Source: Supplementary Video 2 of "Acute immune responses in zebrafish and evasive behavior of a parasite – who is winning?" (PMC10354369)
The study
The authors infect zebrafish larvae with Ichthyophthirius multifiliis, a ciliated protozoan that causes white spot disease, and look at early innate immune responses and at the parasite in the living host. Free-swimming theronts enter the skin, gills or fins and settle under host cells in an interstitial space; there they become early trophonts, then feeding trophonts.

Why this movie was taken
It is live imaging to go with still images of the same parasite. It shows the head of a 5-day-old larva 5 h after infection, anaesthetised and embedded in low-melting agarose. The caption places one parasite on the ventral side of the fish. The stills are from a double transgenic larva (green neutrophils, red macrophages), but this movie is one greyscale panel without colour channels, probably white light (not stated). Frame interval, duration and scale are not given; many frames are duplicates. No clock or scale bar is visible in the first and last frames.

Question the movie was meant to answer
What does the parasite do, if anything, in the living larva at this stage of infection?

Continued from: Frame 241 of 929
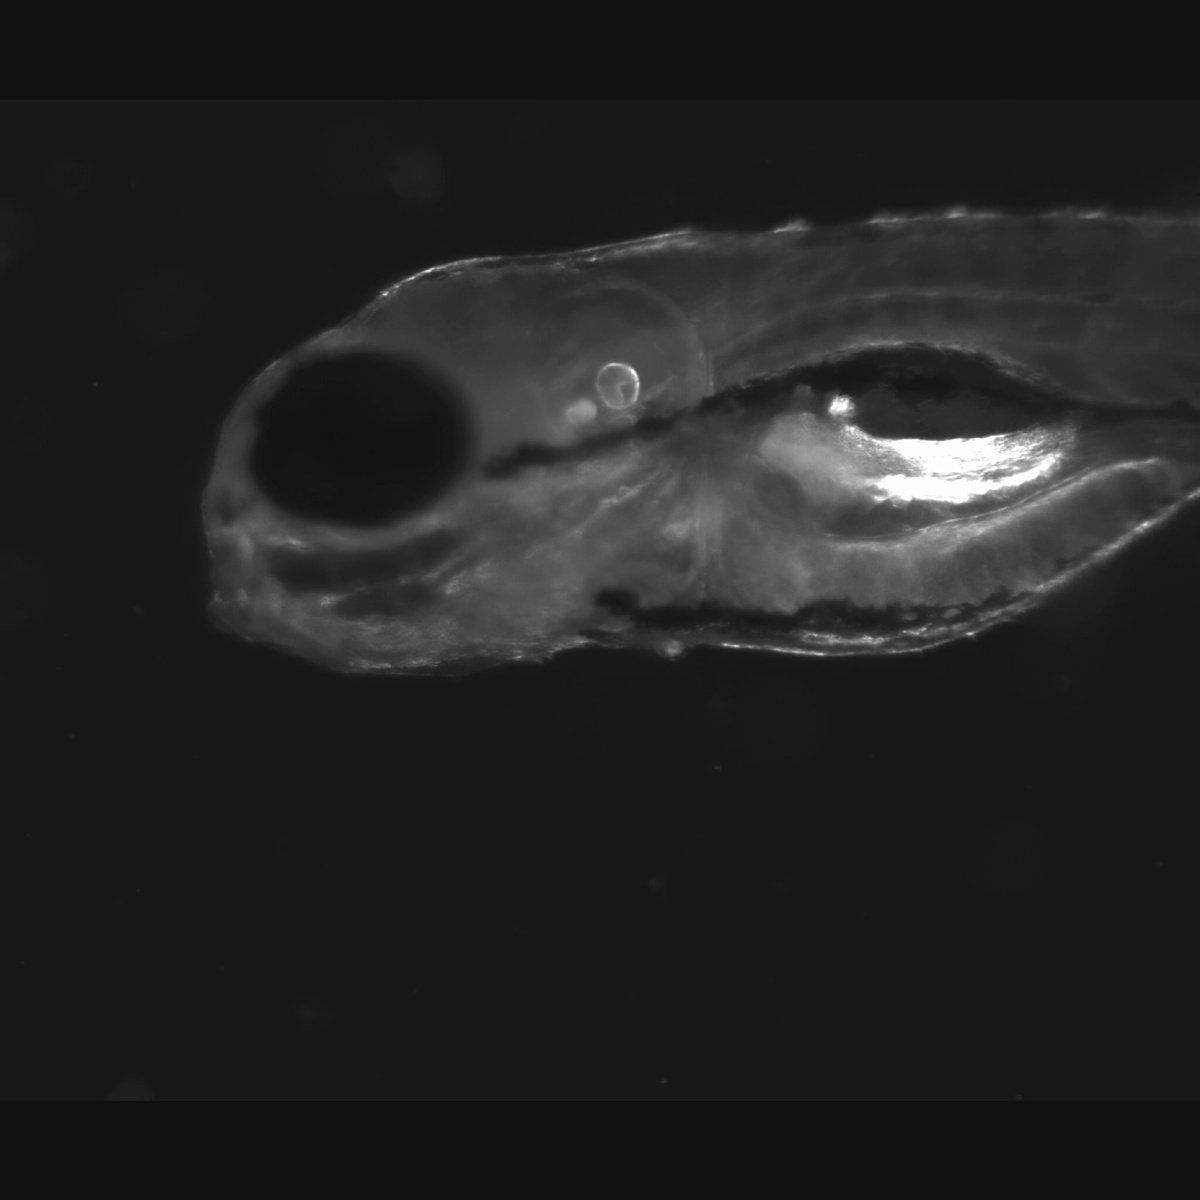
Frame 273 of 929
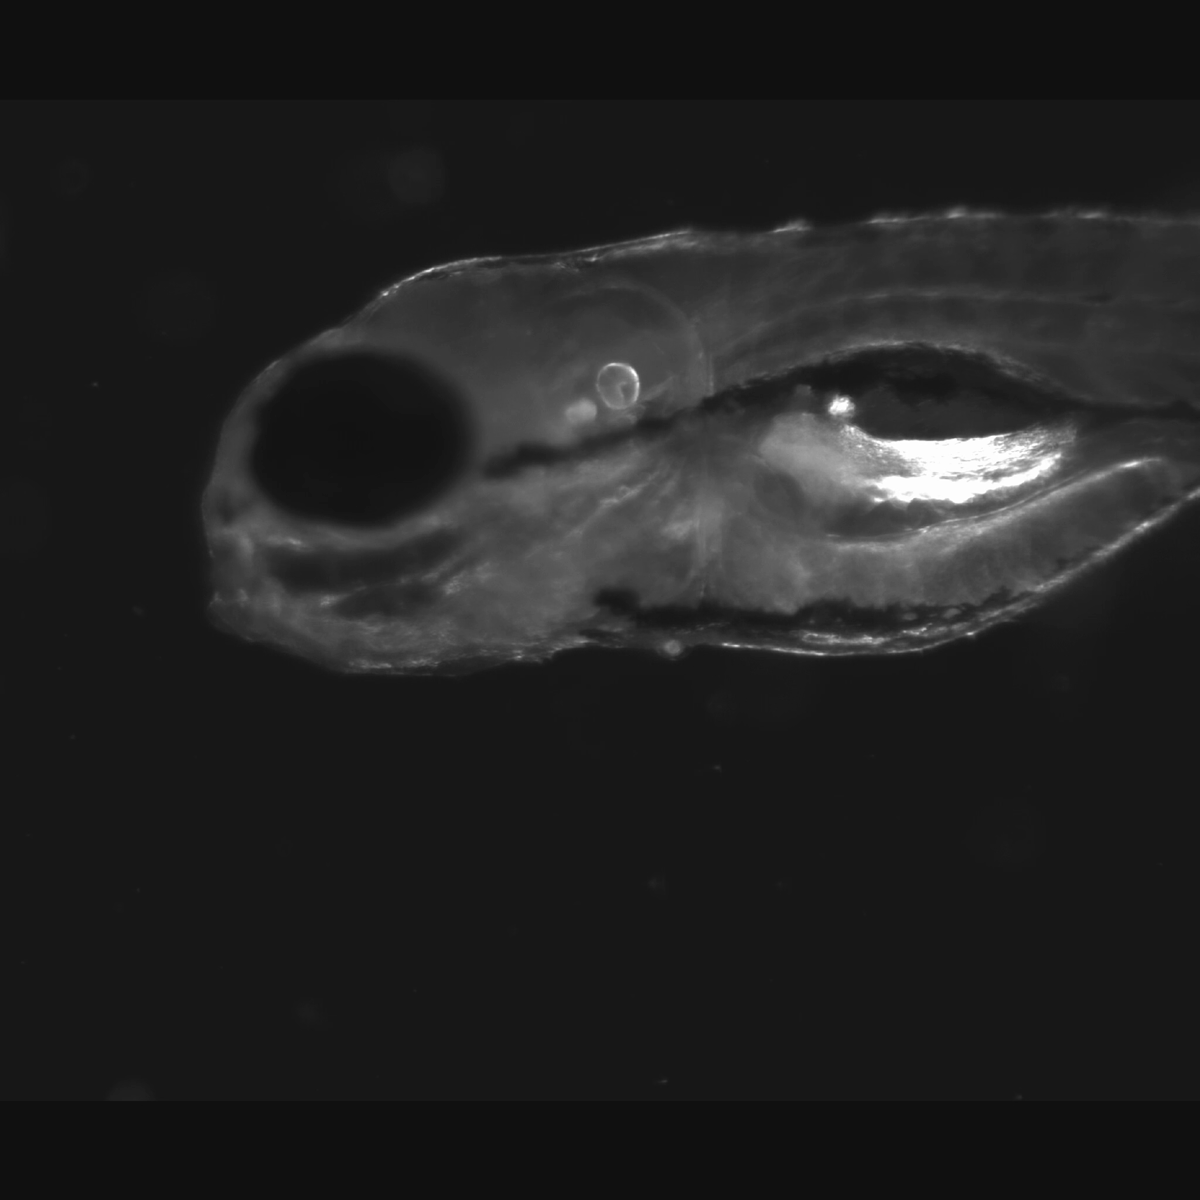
The parasite continues its slow turn in the new direction, its outer edge sweeping toward the head by a further eighth of a turn or so. The ring-like look it takes on here, with a rim around a small bright interior, is one face of the rotating cell coming into view. Its position and size do not change, so it is still turning within its pocket and not crossing the epidermis.

The second gut wave moves forward from the crest. The dip in the intestine's upper border leaves the far tailward end and shifts toward the head, so the wall behind it brightens and recovers its contour. The heart keeps its regular beat. Neither movement matches the parasite's turning in pace, which argues against the host's tissues rotating it.

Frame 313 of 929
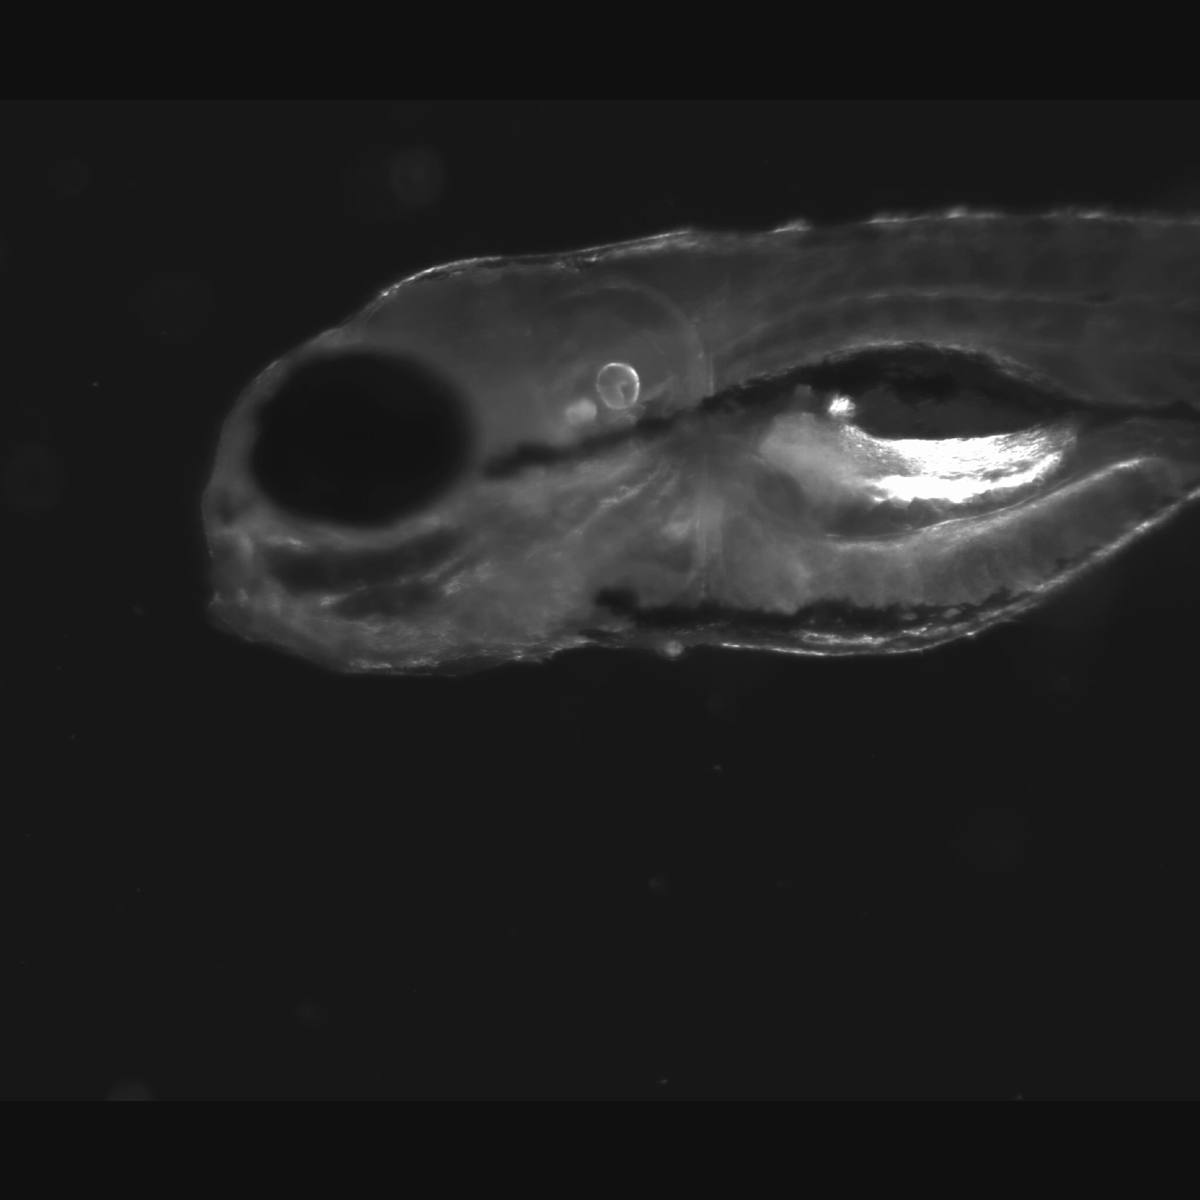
The parasite speeds up and turns by a little under half a turn, its outer edge still sweeping toward the head. The pace is about twice that of the last two intervals, so the cell varies its speed as well as its direction. Variation of this kind is expected if ciliary beating drives the rotation, although the beating itself is too fine to see. It stays centred in the same patch of skin.

The second gut wave advances along the intestine's upper border toward the tailward end of the swim bladder's reflective lining. The crest behind it fades slightly sooner toward the tail as the wall there rises back. The wave keeps the headward direction of the first, and its smooth progress along the wall supports a travelling contraction.

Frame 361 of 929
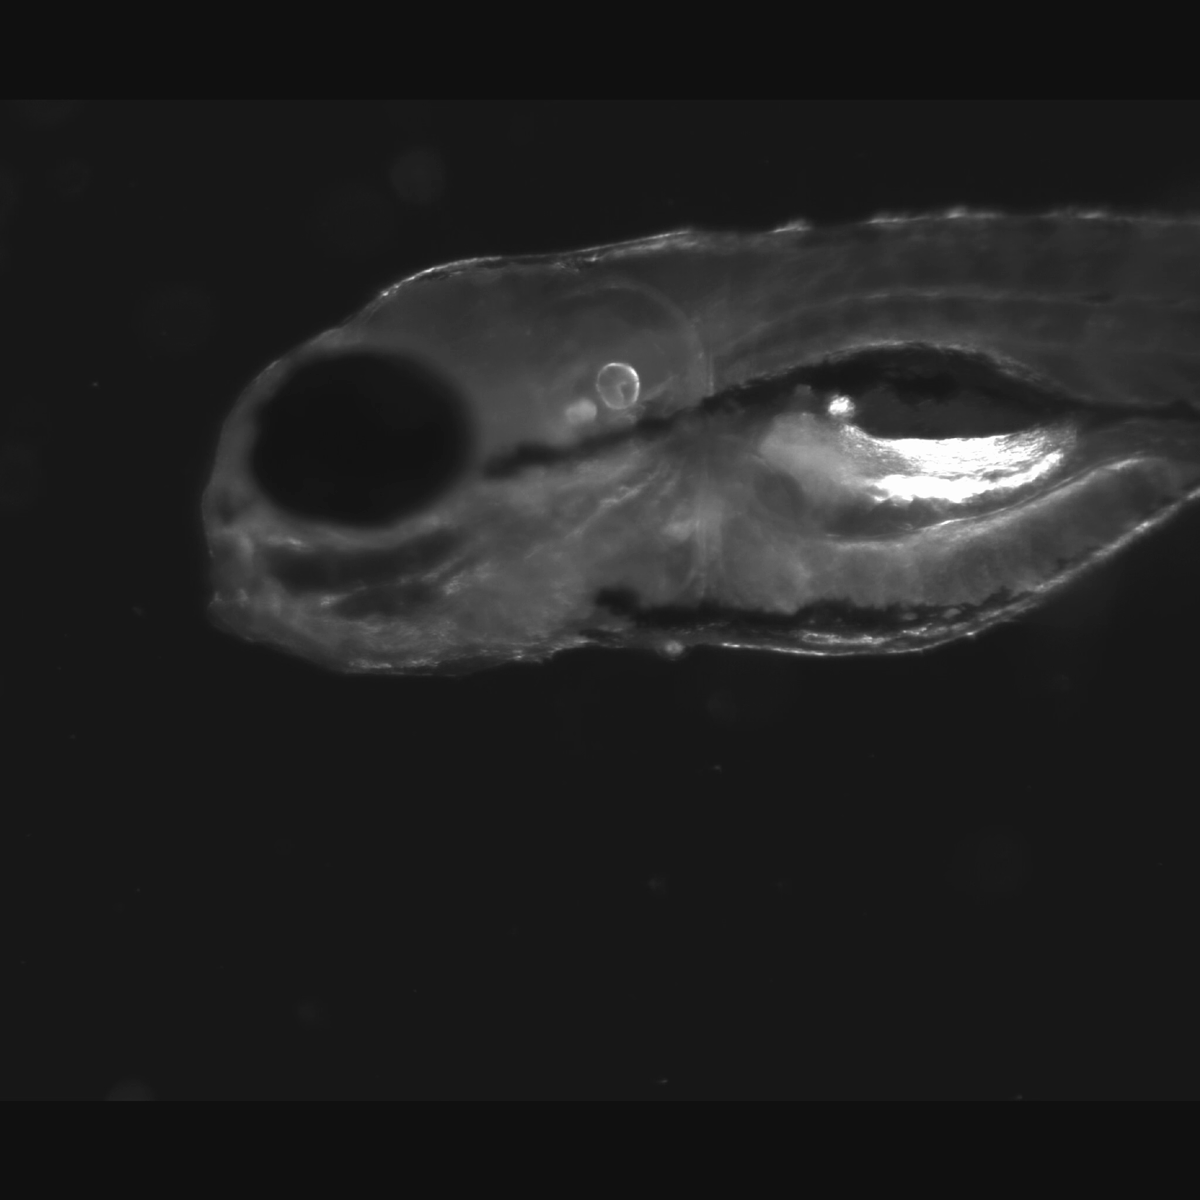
The parasite completes a little less than another half turn in the same direction, then slows almost to a stop toward the end of the interval. Since its last reversal it has turned through more than a full circle without shifting from its pocket. That is strong evidence for an active ciliate at 5 h, because a fixed particle, a host cell or debris has no means of doing this. The skin beside it keeps its smooth contour.

The second gut wave passes beneath the tailward end of the swim bladder's reflective lining. The intestine's upper border behind it returns to a softer, fuller crest that reaches slightly further toward the tail. The wall is therefore recovering from the tail end forward as the wave leaves it.

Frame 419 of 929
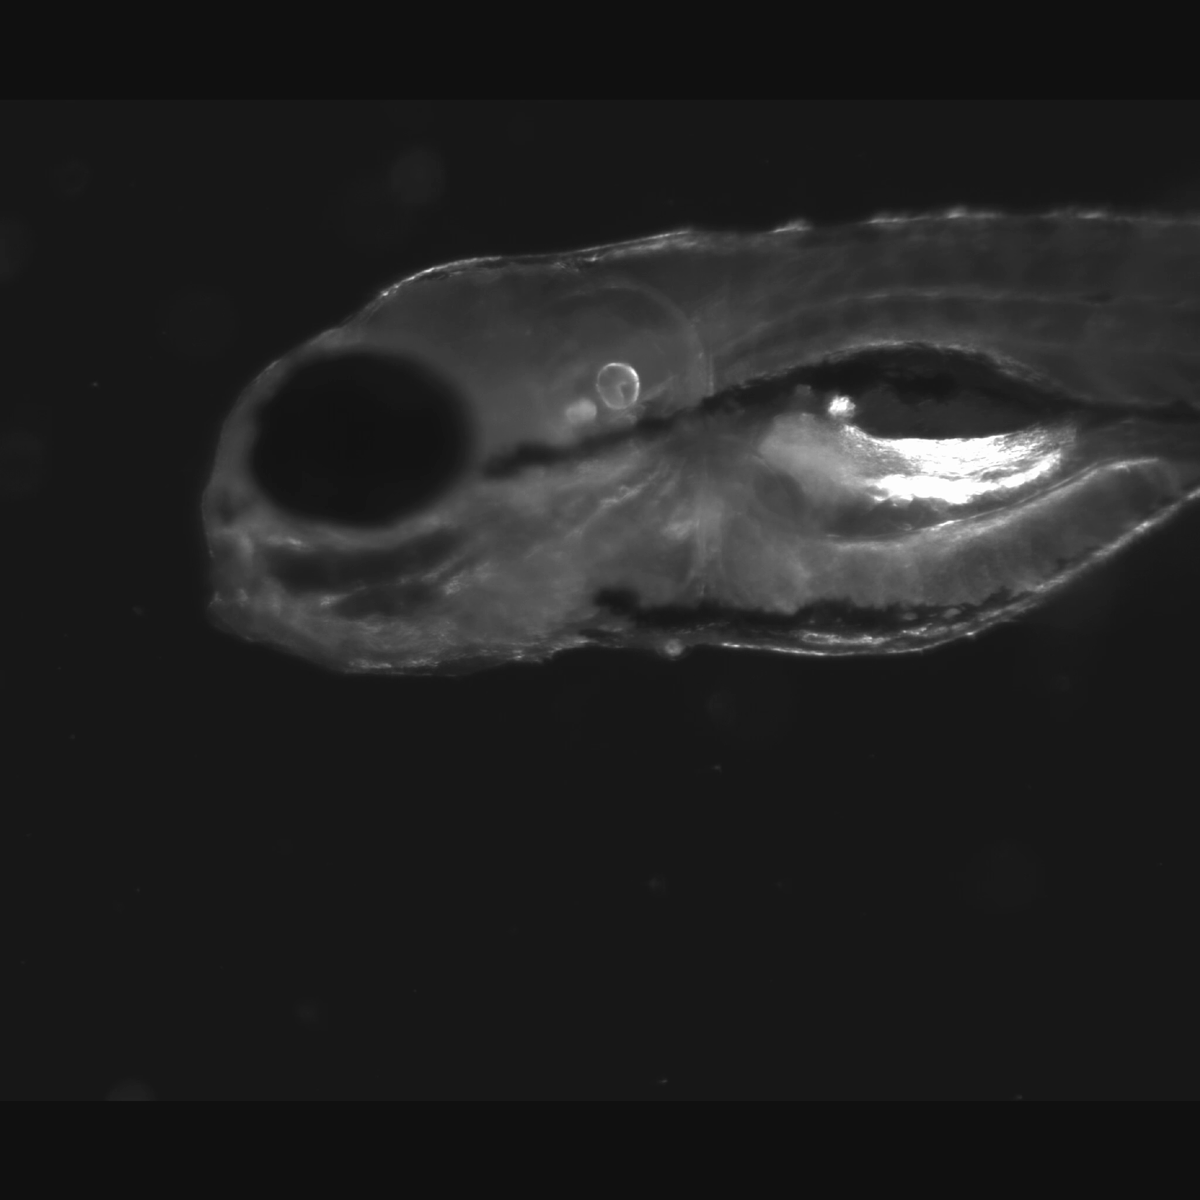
The parasite hesitates and then reverses again. It holds nearly still at the start, with a drawn-out side pointing tailward, and from about frame 370 it turns back by about a quarter to a third of a turn, its outer edge sweeping toward the tail. This third reversal follows a pause, as the second did, so the cell seems to stop before it changes direction.

In the gut, the second wave continues forward beneath the swim bladder while a third begins behind it. The tailward crest of the intestine's upper border flattens, reaches back and starts to turn down toward the belly near the end of the interval. Two dips now lie on the wall at once, one near the front and one at the tailward end, which fits waves that follow each other at a regular spacing.

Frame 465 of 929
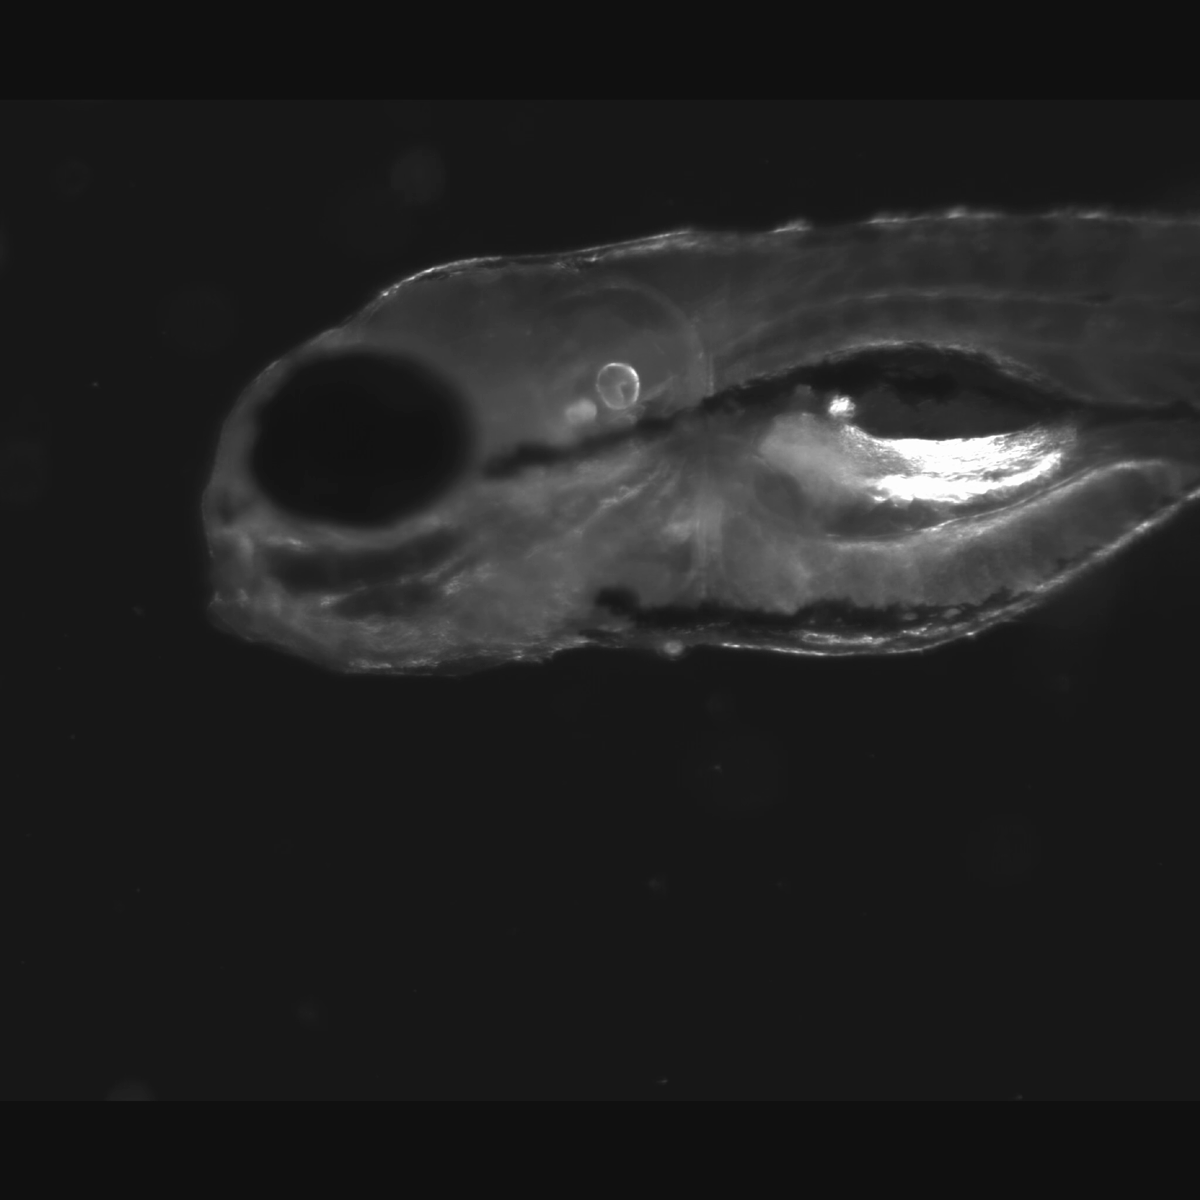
The parasite keeps turning with its outer edge sweeping toward the tail, by between a sixth and a third of a turn, and slows at the end. The pattern of its contents changes quickly here and is matched less well by simple turning, so it is probably tilting as well as spinning in the plane we see. It still occupies the same spot in the belly skin about halfway through the movie.

The third gut wave is now clear at the tailward end of the intestine's upper border. The crest drops toward the belly into a lower, rounded shoulder and its bright line dims, while the second wave fades at the front beneath the swim bladder. This repeats the arrangement seen when the second wave began, so the gut is cycling and not merely fluctuating around a resting shape.

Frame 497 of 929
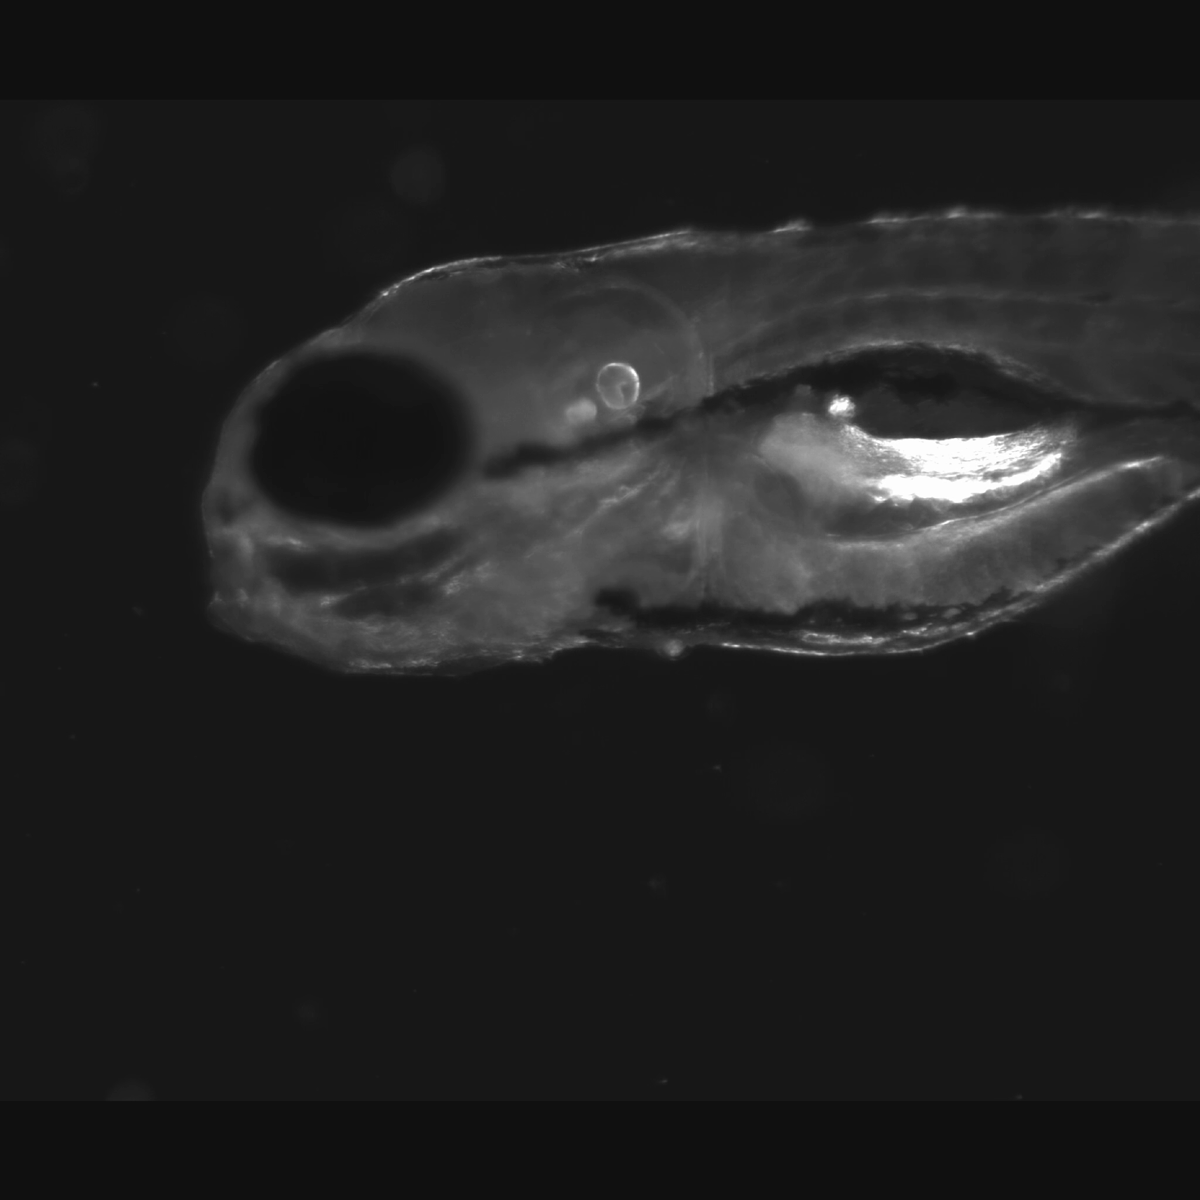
The parasite nearly stops turning in one direction. Its contents still shift between moments, but the net rotation is close to zero, so it is either rocking slightly or turning about an axis we do not see end-on. It is not simply at rest, because its pattern changes while the neighbouring skin holds still. It does not migrate or visibly grow.

The third gut wave spreads forward from the crest. The tailward end of the intestine's upper border straightens into a steady rise with a sharper, brighter corner as the dip moves into the stretch just ahead of it. The wall shifts as well as changing brightness, so this is real movement and not only a change of focus. It is headward again. Beside the parasite the heart keeps its steady beat.

